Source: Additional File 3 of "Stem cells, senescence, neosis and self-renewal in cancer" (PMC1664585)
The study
The authors discuss senescence as a barrier to tumour growth and ask how tumour cell populations keep going. They film individual cells by computerised video time-lapse microscopy, with attention to large, multinucleate or polyploid cells that appear in senescent phases of a culture.

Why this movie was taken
It follows HTB11 cells, a human metastatic neuroblastoma line, in culture without carcinogen or drug treatment ('spontaneous'). The images are greyscale transmitted light, apparently phase contrast, with no fluorescent marker. There is one panel, but two sequences are shown one after the other: in the first half the cell of interest lies vertically at the centre right; in the second half it lies horizontally in the centre. Images were recorded every 10 min and play at 15 frames/s. No clock or scale bar is visible; scale is not given. The green strip at the right edge is unexplained, probably a recording artefact.

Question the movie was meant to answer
What happens to the indicated cell in each half over time, and do its shape, contents or surroundings change?

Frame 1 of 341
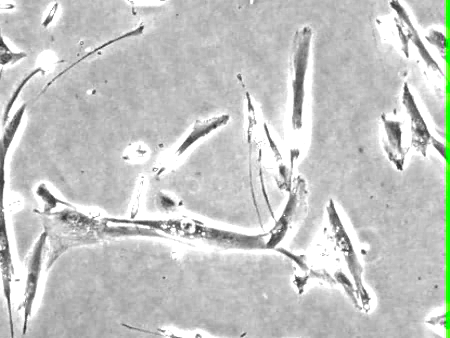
These are HTB11 neuroblastoma cells growing untreated on a flat substrate, where each cell's shape reflects a balance between adhesion, actomyosin contraction and microtubule-supported extension. Neuroblastoma lines often mix neurite-bearing cells with flatter, strongly adherent ones, and this sparse culture looks similarly varied: most cells are spindles, some with long thin processes, while a much larger cell or overlapping pair stretches across the middle. Its spread, fan-like end holds a probable nucleus in granular cytoplasm, and refractile granules or vacuoles lie further along the body. That size would fit a polyploid or senescent cell, but a single frame without a DNA or senescence marker cannot show either.

The experiment asks whether such cells simply persist, die, or divide in some way, normal or unusual, that yields new cells. The likely cell of interest is the upright one at centre right, whose slender, phase-dark body narrows into a bright, thicker region near the neighbouring processes. It is attached and elongated, with no sign of mitotic rounding, although its lower boundary is unclear where cells overlap. A few compact, bright cells nearby have little contact with the substrate; they could be mitotic, dying or loosely attached, and only their later behaviour can distinguish these.

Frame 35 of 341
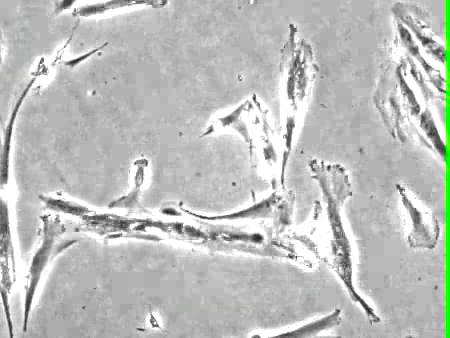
The upright cell stays attached and changes from a narrow rod into a spindle: its upper part broadens and flattens around granular contents, while its lower end thins to a tail. This suggests outward spreading at one end with tension along the tail; nothing here indicates mitosis or budding of small cells.

Its neighbours are actively motile. The cell below and to its right first draws in its pointed end, then extends a new arm that opens into a ruffled fan, probably driven by branched-actin assembly. The cell at far right advances with a broad front and later shortens its trailing end, as adhesion release and actomyosin contraction would produce. The long process at upper left shortens sharply early on.

The large horizontal structure now resolves into several overlapping, aligned spindles, so the overlapping-cells reading gains support over one giant cell. One compact, bright cell proves to be alive and only loosely attached: it elongates within about an hour, joins the tip of the oblique spindle, lets go after about 4 h and briefly rounds up, then moves to a small ruffled lamella at the bundle's edge, where it now looks stalked. At 10 min per frame, this interval spans nearly 6 hours.

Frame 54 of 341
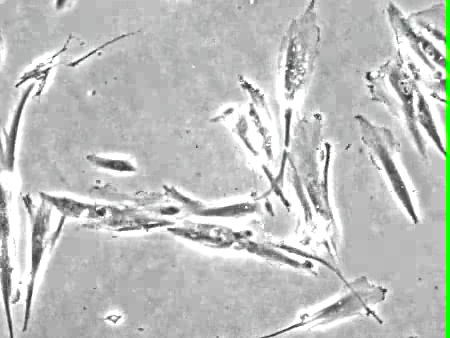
The upright cell is still spreading rather than dividing. Its upper end flattens and broadens, then reaches farther outward, while its tail stays thin and anchored among neighbouring processes. Bright granules or vacuoles now stand out around its centre, partly because the body is flatter. Senescence, autophagy or stress could each produce these.

The far-right cell reverses polarity: its broad end tapers into a tail, while its pointed end opens into a ruffled lamella and the tail follows. Probably Rac-driven actin assembly has shifted poles and rear contraction has followed. Its neighbour's fan splits into competing lobes, leaving one broad sheet beside a narrow process.

The small stalked cell quickly rounds up and parts from the bundle, then respreads within about an hour as one free spindle. It had come to the bundle from the oblique spindle's tip a few hours earlier, so it is a passing cell that touched and left, not a product of the bundle, and only one cell emerges, which argues against mitosis. The bundle itself is loosening into separate spindles, further weakening the single-giant-cell reading.

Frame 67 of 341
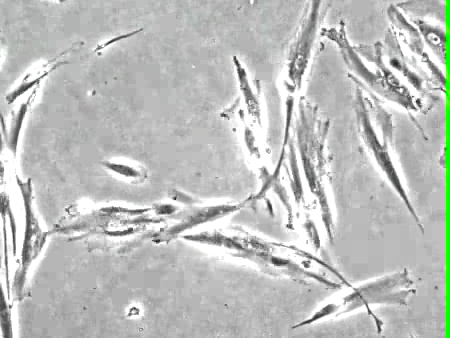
The upright cell is migrating outward against its anchored tail. Its broad upper end narrows and leaves the field, its body becomes slimmer, and the tail keeps its link to the horizontal spindle. Contractile tension probably explains the slimming. A pale oval, likely a nucleus, now shows, but neither division nor budding does.

At the left end of the bundle, one cell withdraws its pointed arm, gathers around a dark centre with an irregular, ruffled rim, and ends as a compact, bright body, all in about 90 min. Actomyosin contraction with adhesion loss would do this, but early mitotic rounding or death remains possible. The neighbouring cell retracts its oblique arm and is then drawn into a corner where it meets the bundle, consistent with tension at the contact.

The lower-right cell advances its fan and reels in its rear. A cell in the far-right cluster extends a ruffled arm toward the upright cell, leaving a thin trailing fibre.

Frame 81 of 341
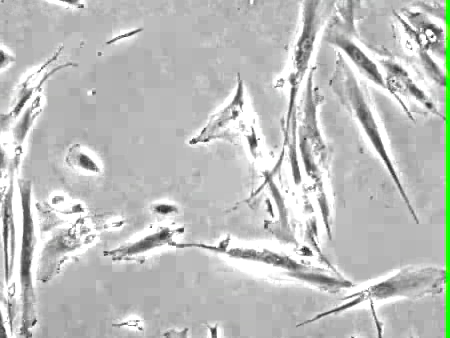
The bundle is coming apart, and its recoil supports the earlier tension reading. Over about 140 min its left end lets go of the neighbouring cell, whose pulled-out corner straightens, and then opens a broad, ruffled lamella around a granular, vacuole-rich centre. The middle spindle shortens and parts from the upright cell's tail, leaving frayed fibres. A small phase-dark cell left free was already a distinct body in the bundle, so separation explains it.

Two other small bodies appear at the larger cells. At the upright cell's pinched waist a ragged knob shows within about 40 min and becomes a small, ringed, refractile body with fine processes, still lying close beside the waist. On the horizontal spindle, a dark rounded body at one shoulder rises clear of the cell outline over about an hour. Budding could produce either, but so could small overlying cells moving off, and no nucleus or membrane boundary is visible to decide.

The compact bright body at the left end now shows a ring-like form beside a smaller dark one; late division, blebbing or death could each look like this. Left of the upright cell, a neighbour extends a sharp-cornered fan, and the free small spindle opens a curved lamella and turns.

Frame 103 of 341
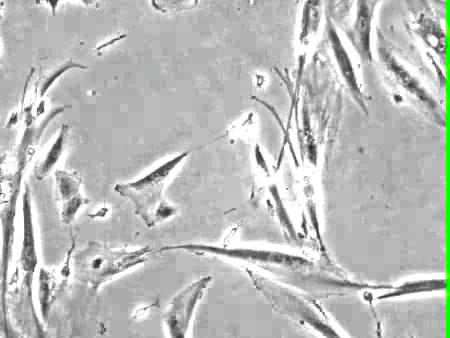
Mitosis is now the best reading for the compact bright body on the left. Within about 40 min its two parts spread into similar small cells with ruffled margins, and they stay side by side through this interval, as sister cells re-adhering after division would. Death is unlikely, although chromosomes were never visible.

Several small bodies now become free. The one at the upright cell's waist moves clear within about 30 min and stays nearby as a three-pointed, shape-changing, refractile body. The one on the horizontal spindle's shoulder also loosens, then rounds up briefly and respreads as a ragged form. At the left-hand sheet, where I had seen a vacuole-rich centre, small dark cells elongate and grow thin processes, and a tiny refractile one crawls off. All behave as living cells or motile fragments; release by budding and departure of overlying cells both remain possible.

The fan-shaped cell beside the upright cell collapses to a rod and crawls away, drawing out a retraction fibre, then opens a lamella that reaches the small free cell. The horizontal spindle's left end spreads back to the left-hand group. A neighbour spreads a broad sheet alongside the upright cell, which keeps its thin tail and does not divide in two.

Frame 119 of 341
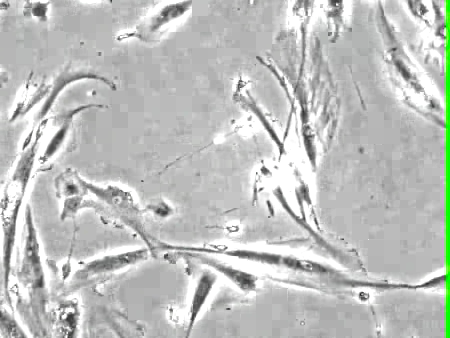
The fan-shaped cell moves by trading attachments, and tension reshapes it. Within about 80 min one arm reaches the horizontal spindle and another approaches the sister pair; its edges then bow inward between these anchors, as contractile actin would pull them. Once the arm meets the sisters, the old tail lets go, leaving a long beaded retraction fibre, and the body flattens into a band bridging them to the spindle. Its round inclusion may be a nucleolus or vacuole. A small refractile cell reaches its left arm and is then lost from view; overlap or engulfment could explain this.

The sisters remain paired and attached, further supporting completed mitosis. Two cells below the spindle draw in their rears and move up to it. A dark spindle at upper right leaves the field, trailing a thin fibre. Among the crowded central cells, one curved process thickens into a straight rod, and another cell extends toward the horizontal spindle. The upright cell's thin tail persists, with no visible division or budding.

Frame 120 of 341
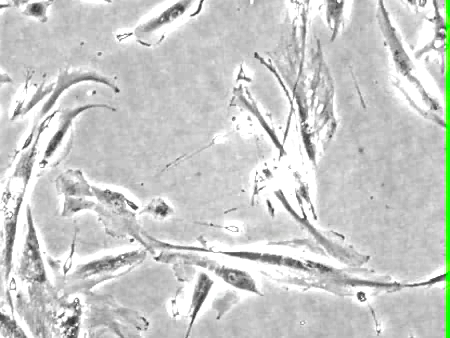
Little changes in this 10-minute step. Most of the apparent differences are fine detail restored by an image refresh, so they should not be read as sudden spreading or loss of contents.

The sisters remain attached as two separate, thin-edged cells, with the bridging cell still stretched between them and the horizontal spindle. Its ragged lower margin now reads as a thin lamella, so the body is flatter and broader than it seemed. A slender dark form lies along its upper edge. This could be a fold or a small cell lying on it, perhaps the refractile cell lost earlier, but neither engulfment nor budding is shown. The beaded fibre below the sisters now stops short of them, probably because its weak end has let go.

Beside the upright cell's tail, a broad sheet with pale, vacuole-like spots is clearer. It fits a very flat, spread cell, but is not evidence of senescence by itself. The tail persists, and no new division is visible.

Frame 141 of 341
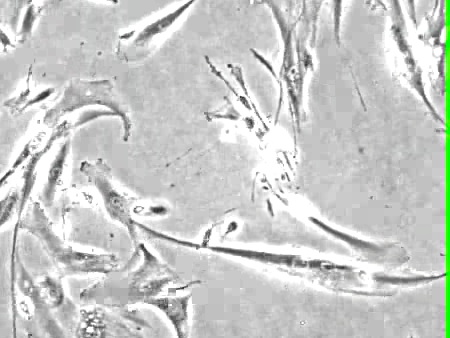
Over these 3.5 hours the left-hand group changes attachments, and the presumed sisters lose theirs. Within about 30 min the flat pair shrinks to a ragged, bright form, then gathers into a bright, unattached-looking body that fades toward small refractile remnants. Detachment or death of the pair is likely, but collapse some 6 h after separation does not count against their having been born by mitosis. The bridging cell survives, draws its end in, then sends out a knob that opens into a ruffled lamella, typical of renewed actin protrusion. Cells below the spindle crawl left and link into concave-edged sheets, as contractile tension between anchors would produce.

Below the pair, one small bright body rounds for nearly an hour, stretches into a three-pointed form reaching toward the bridging cell, and is then two separate bodies, one dark and triangular, one refractile; both keep changing shape. A small cell dividing, a fragment tearing, or two overlapping cells parting could each give this.

The neighbour's broad sheet beside the upright cell's tail narrows within about half an hour, so its flatness was reversible. Several slender small cells fan out from the bright cluster at the base, where overlap hides their origin. A small tailed cell is drawn onto the horizontal spindle, leaving a bright spot there; overlap or engulfment are both possible.

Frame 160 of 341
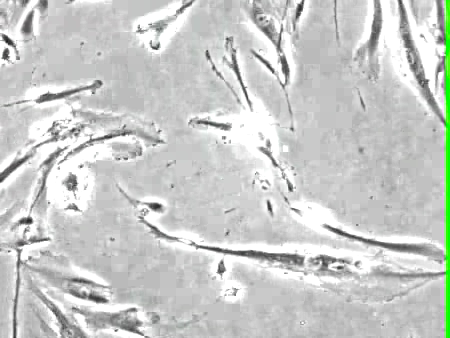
Over these three hours contacts keep failing and re-forming, and the left-hand group rearranges. The bridging cell shortens, flattens briefly, then pulls over to the left-hand bundle, paying out a thin tail to the small cell at the horizontal spindle's tip. In the last half hour it stops being a dark spindle and becomes a bright, refractile mass beneath the arched cells, parting from its tail. Mitotic rounding would do this, though detachment or stress remains possible.

Beside it lies a spindle with a clear, ringed nucleus, and around that spindle several slender, ragged forms extend. At least some of these are the small shape-changing bodies already seen here, so they cannot all be remnants of the presumed sisters. At the very end the nucleated spindle itself contracts within about 10 min into a compact dark centre inside a wide bright halo, with a small triangular body beneath it; rounding this fast fits sudden loss of attachment at least as well as mitosis.

The small dark cell on the horizontal spindle slips across it. A bright body near it appears first along a neighbour's thin process, so it may be a riding cell or a shed fragment. Above the basal cluster a thin tail draws clear, and the cluster's slender cells persist without visible division.

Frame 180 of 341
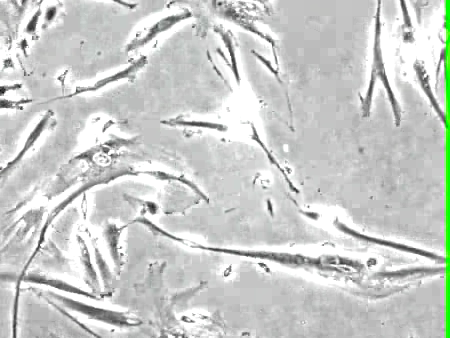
The bridging cell, not the nucleated spindle, is the likelier one to have divided. About an hour after it became a bright mass, two similar dark cells stand side by side where it lay and spread into spindles, as daughters re-adhering after mitosis would, although the split itself is hidden by the halo. The nucleated spindle respreads within about 40 min as one cell with the same single ringed nucleus, so its brief rounding was contraction or detachment without division. By the end three elongated neighbours lie between the arched bundle and the cells below. Small dark, pointed bodies among them were already present and keep changing shape.

The flat bundle cell keeps a ringed, vacuole-like body for over two hours, lately with granules inside it; it could be a vacuolated nucleus or an engulfed cell. Its neighbour's arched edge smooths as if under tension, while a ruffled fan reaches the small cell at the horizontal spindle's tip. At upper right, one cell's broad front splits into a deep fork, probably from competing protrusions with retraction between them.

Below the horizontal spindle, a bright round body gives way to paired refractile forms near thin lamellae; division, debris and death all remain possible. The vacuolated cell above the basal cluster broadens, without visible division.

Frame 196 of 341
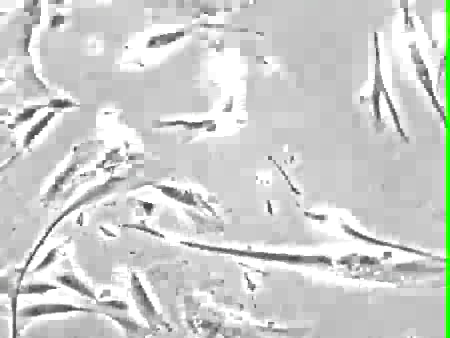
The strongest event is probably another division in the left-hand group. The leftmost of the three elongated cells rounds into a refractile, ragged body within about 50 min; some 30 min later, two similar dark cells lie beside it and spread into spindles. That sequence fits mitotic rounding and re-adhesion, although overlap hides the actual split. Two or three tiny slender bodies remain at the site, then drift apart. The ragged forms seen there before make surface-riding cells or shed fragments at least as likely as small offspring from budding.

The other two cells stay spindle-shaped and crawl away, breaking the thin link to the horizontal spindle's tip. Above the arch, the flat cell condenses into a separate spindle with a serrated front, while the ringed body persists nearby, arguing against rapid digestion or dispersal. At upper left, a long tail breaks and its owner shortens, consistent with tension release. The forked cell's arms close together, suggesting one protrusion is being withdrawn. The horizontal spindle keeps its granular centre without dividing; coarse compression at the end makes apparent gaps in thin processes unreliable.

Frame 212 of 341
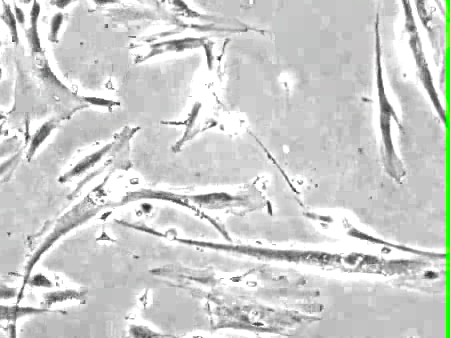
The small slender bodies beneath the arch behave as living, adherent cells or cell fragments. They repeatedly switch between spindle and three-pointed shapes, and one crawls along the arch to the horizontal spindle's left tip, so inert debris is now unlikely. Active actin remodelling would produce this, but whether they contain nuclei or arose by division or budding remains unknown.

The forked cell at upper right resolves its competing fronts: one arm broadens into a lamella and advances while the other shrinks to a spur, supporting the withdrawal reading. The serrated-front cell slides a broad lamella outward until it meets a small refractile cell. Behind the arch, another cell briefly gathers into a ragged, granular body and re-elongates within about 50 min, without visible division.

The lower-left spindles crawl outward, exposing free substrate. The horizontal spindle keeps its granular, ringed centre and does not divide. A dark small cell appears near its right end, probably arriving from outside the field.

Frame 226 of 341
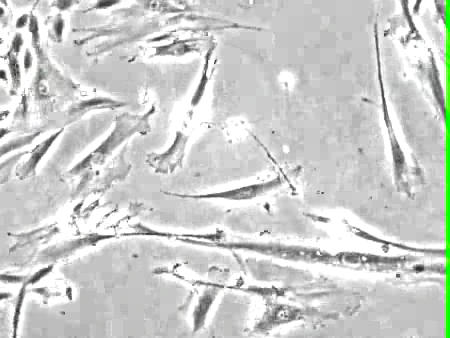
The arched cell straightens abruptly and becomes aligned with the horizontal spindle. The bow persists for about 90 min, then flattens within roughly 30 min, as release of an attachment under actomyosin tension would allow. In the same step, the refractile mass on it opens into several slender small cells or fragments, and the ringed, granule-filled body that had sat there for hours can no longer be recognised. Cells already stacked there could simply be parting, and at least one dark small cell had crawled onto the arch; release from, or break-up of, the ringed structure, multipolar division and budding cannot be excluded.

At the arch's lower end, two cells gather. One becomes a dark round body for about 40 min and then re-elongates as a single oblique spindle, so it contracted without dividing; the other turns refractile and ragged and begins to resolve into small spindle-like and pointed forms.

The spindle along the arch's right arm breaks free early and crawls to the beaded process, trailing a thin tail. Above it, a cell withdraws its side arm and opens a ruffled fan at one end, suggesting actin protrusion is now concentrated at one front. Another spindle enters below the horizontal one, whose ringed centre looks slimmer but does not divide.

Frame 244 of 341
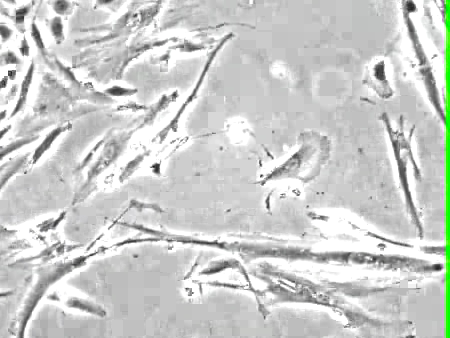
The spindle above the horizontal cell changes into a fan-shaped crawler. Its outer end opens a broad, thin lamella within about an hour while the long tail stays anchored, and only in the last hour does the tail reel in. Protrusion first, then rear release, fits branched-actin assembly followed by actomyosin contraction. The upright spindle at right instead draws in its long upper tail within about an hour, and that same end then opens a ruffled lamella that splits into prongs. Meanwhile its broad lower front narrows and grows steadily into a thin process that reaches the horizontal spindle. It has become drawn out between two ends rather than committed to one front. A small cell leaves the upper-right cluster, carrying its dark body behind a thin front.

The slender bodies on the arch disperse leftward, but one stays as a thin, angular, branched form; whether it has a nucleus is unclear. The arch's straightening did not last: its left end meets the dark oblique cell at its foot within about 90 min and is pulled back into a bow, probably by tension through that new contact. A dark spindle slides along the flat left-hand cell's margin and separates near its tip, so it was a neighbouring or overlying cell, not a visible product of division. The horizontal spindle still does not divide.

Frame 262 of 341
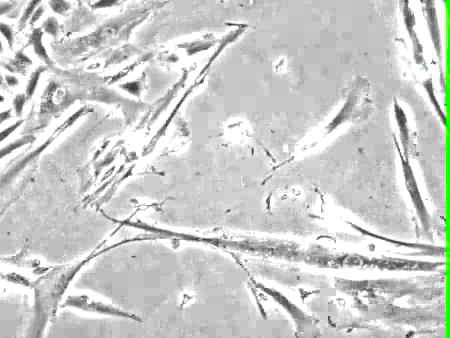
The horizontal spindle stays stretched and attached without dividing while bright granules become more numerous along its body and the ringed, probably nuclear, region persists. Vacuoles, lysosomes or lipid droplets could look like this, and some may be fragments lying on it.

Below it, the flat cell loses hold on one side abruptly, within about 30 min, and gathers into a granular patch that then respreads, as recoil after adhesion failure would produce. A small, dark, pointed body is drawn out from the torn edge and separates over the next hour or so. It could be a fragment pulled off by tension or a small cell that lay there. The dark cell beside it straightens into a spindle and crawls outward, so it was probably a neighbour freed by the retraction; it passes a thin rod-like process to which another small body clings.

The fan-shaped crawler folds its lamella into a narrow spindle, then reopens a front at the same end and advances, drawing its tail thin. The small cell from the upper-right cluster elongates and meets the upright spindle tip to tip within about 90 min, later drawing in its own tail.

Slender bodies collect at the left bundle's lower end, but division or budding is not visible there; gathering or uncovering of existing ones is equally possible.

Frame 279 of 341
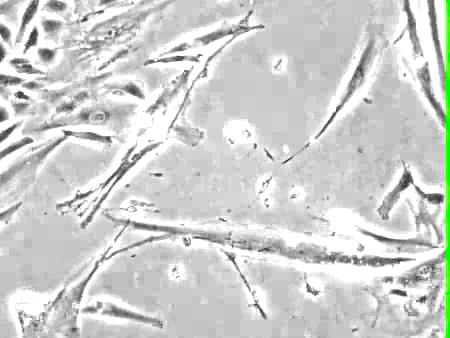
The horizontal spindle draws in its right end to a tapered tip without dividing. Its right half narrows inside a stronger halo, as contraction into a thicker, less spread body would produce. The bright granules look sparser and the ring is hard to pick out among dark granules, though a coarse image refresh midway makes the granule loss uncertain; either way, granularity alone is no sign of senescence.

The small pointed body freed from the flat cell crawls on over bare substrate, changing shape, and the one on the thin rod slides along it. Both are therefore motile, whether or not they have nuclei.

The slender bodies on the left bundle line up and lengthen into a few thin spindles with diverging tips. They are already separate at the outset, so regrouping and elongation fit better than new division or budding. Behind them, a dark cell slides along the arched margin to its tip. A ringed body moves with the flat cell above, favouring something inside it, perhaps a vacuole or nucleus; it is not the ringed body seen earlier at the arch, which lay in another cell.

At right, the upright spindle and its partner shorten and fold into a branched cluster. The fan-shaped crawler advances, and its tail tip pulls free and catches again a short way on. At lower left, a bright, ragged body appears late; mitosis, detachment and death remain open.

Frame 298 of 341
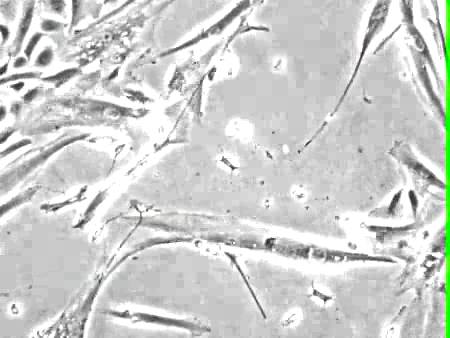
The horizontal spindle still does not divide, but its two halves diverge. Its left end thins into a pale sheet, while its right half stays dense and gains bright vacuole-like bodies, including one distinct ringed body. A compact dark body near the middle appears only in the last half hour, at the upper margin; a condensed nucleus, inclusion or overlying cell could explain it.

At right, the folded cluster resolves into two similar slender cells over about 100 min. Without visible mitotic rounding, separation of overlapping cells seems more likely than division. Its neighbour reopens a ruffled front.

The upper-right crawler moves outward and draws its tail into a long thin thread, whose tip stays fixed where it last caught; adhesion at that point is now outlasting the cell's pull. The left bundle's side arm reaches the arch tip, then thins to a beaded thread as tension would produce. The ringed body stays with the lengthening flat cell, supporting an internal location. Two small bodies change shape: the pointed one crawls across the substrate, and the other slides off the end of the thin rod and becomes free, showing active motility. The lower-left ragged body disappears without a recognisable daughter pair, weakening mitosis.

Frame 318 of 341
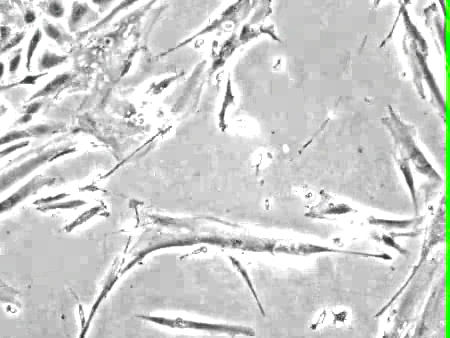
The horizontal spindle still does not divide, and it slims under what is probably contractile tension. The ringed body in its right half persists for over two hours, stands out most clearly as a separate bulge for about half an hour, and then loses its outline by the end, while the right tip draws out to a thin, knobbed tail. Collapse or flattening of a large vacuole would do this; a nucleus passing out of focus cannot be excluded. The compact dark body beside it stays at the upper margin for about three hours before fading, so it was not an artefact, but it gives no sign of mitosis. At lower left, the foot of the arched process collapses from a granular end to a narrow stalk.

On the left, a dark spindle pulls free of the side arm, leaving a taut thread. The ragged body near it resolves into two slender parallel ones without rounding, so overlap or fragmentation seems likelier than mitosis. The flat cell spreads into a pale sheet reaching this thread, while its ringed body stays in a refractile cluster at the tip, weakening my internal reading.

At right, the two similar cells part: one elongates beside its neighbour, while the other probably crawls out and opens a ruffled fan. The upper-right crawler's tail snaps, stranding a fragment on the substrate.

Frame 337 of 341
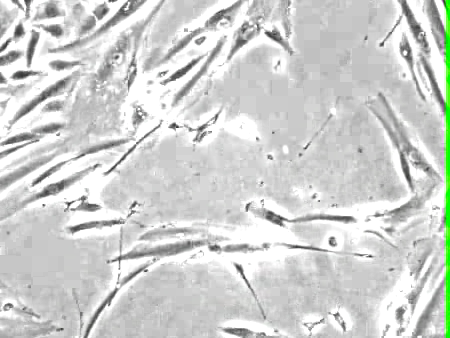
The horizontal spindle behaves less like one long cell than several stacked ones. About halfway through these three hours its left part lifts off the arched process and draws into its own pointed tip, while a paler slender body separates above it. A dark knot divides the left and right halves, probably marking a cell boundary or an overlying body. I called this a single, undividing cell too confidently; with no mitotic rounding, overlapping cells parting under tension is simplest, though fission of one large cell cannot be excluded.

Beside the taut thread, part of the flat sheet condenses within about an hour into a dark granular body and joins the refractile cluster; contraction or a cell emerging from under the sheet would do this. The thread's lower end then releases and shortens into a rod.

Below the upper group, a hanging dark process curls, detaches and becomes a mobile, angular form, perhaps a small cell or a fragment. At right, the ruffled cell elongates and crawls inward, leaving refractile remnants.

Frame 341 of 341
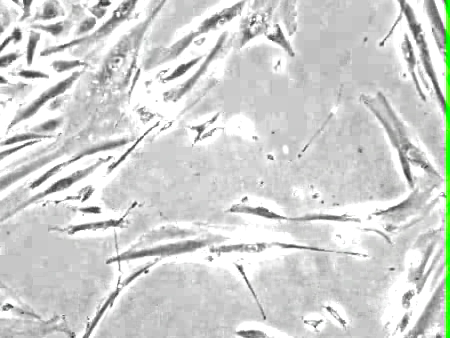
The horizontal spindle ends the movie looking more like overlapping cells than one cell, and it shows no division. Over these 40 min the dark knot between its halves leaves the axis, and only a small dark body remains at the lower margin. That favours an overlying cell or fragment over a condensed nucleus. The left half now tapers past the vacuole-bearing right half, as two cells under tension would, though late separation of one large cell remains possible.

Near its right tip, a small ringed round body gives way within about 10 min to faint refractile pieces. Rupture or fragmentation is likely, though rapid spreading is possible. The blunt-ended cell above flattens and draws out its free end, resuming extension.

The small angular forms keep remodelling: one becomes star-shaped, and the pair at left separates into a ragged form and a spindle. They are motile, but their nuclei and origin stay unresolved, so budding is neither shown nor excluded.

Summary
These neuroblastoma cells move by pushing out ruffled lamellae, probably through branched actin, while contraction and adhesion release bring up the rear. They also pull on one another, so bundles bow, thin and recoil as contacts fail. The clip spans about 57 hours if it is continuous at 10 min per frame.

The upright cell broadens from about 6 h and moves outward on an anchored tail by 11 h. Between about 11.5 and 14 h a small refractile body appears at its pinched waist and becomes free, while a dark body lifts off the horizontal spindle. The upright cell itself never visibly divides in two, and after about 15 h a sheet-like neighbour beside it makes its outline hard to follow. The central bundle loosens from 9 to 13 h, and slender small cells fan out from the upright cell's base by 23 h. Rounding followed by two similar re-spreading cells suggests mitosis on the left at about 11–14 h, 26–27 h and 30–31 h. Several other cells round up and respread as one cell, so rounding alone is not division here.

The horizontal spindle gains granules between 40 and 44 h, then parts into tapered left and right halves from about 54 h. By 43 h small cells crowd the upper left, through proliferation, immigration or both.

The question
The movie answers this partly. Shape, contents and surroundings clearly change, but the origin of new small cells is not resolved. The upright cell spreads, shows bright granules, slims and leaves a tail (frames 35–81); a small body comes away from its waist (frames 71–84), and small slender cells appear around its base (frames 103–141), where overlap hides whether they were released, born or already stacked. The horizontal cell has a dark body rise off its shoulder (frames 73–86), changes granularity (frames 244–279), shows ringed and dark bodies (292–318), and parts lengthwise (318–341), more like overlapping cells than division. These releases are what budding would look like, but a small cell lying on a large one and then leaving would look the same. Small mononuclear cells arising from multinucleate giants have been proposed in irradiated glioblastoma cultures (PMC9865596); here nuclei, senescence and polyploidy cannot be judged without markers. The same cells run through the whole clip with no cut between two sequences, so the intended target cells remain partly uncertain.

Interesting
1. Small bodies that come away from larger cells stay motile. One leaves the upright cell's waist (frames 71–84), one small bright body becomes two (127–133), and one is drawn from a retracting flat cell's edge (252–258) and is then followed, crawling but neither growing nor dividing, for nearly 14 h to the end. They could be small nucleated cells or fragments without nuclei; enucleated cells are known to migrate on flat surfaces (PMC7500557), so motility does not settle it. A live DNA dye with a membrane label, followed by tracking of whether they grow and divide, would.

2. Large ringed bodies appear in at least three places: at the arch (about frames 162–218), in the upper flat cell (about 215–307) and in the horizontal spindle (292–314). The first is lost just as several slender small bodies appear there, which could be release, break-up or coincidence. Each could be a vacuolated nucleus, a large vacuole or an engulfed cell. I am confident they are separate structures but not of what they are. Confocal imaging with nuclear, membrane and lysosome markers in mixed, differently labelled cells would test this.

3. Cells repeatedly align on and slide along each other, and bundles later come apart. Neighbours may serve as tracks, making several cells resemble one giant cell. I am fairly confident of the sliding. Sparse mosaic labelling would reveal boundaries; laser cutting or myosin inhibition would test tension.

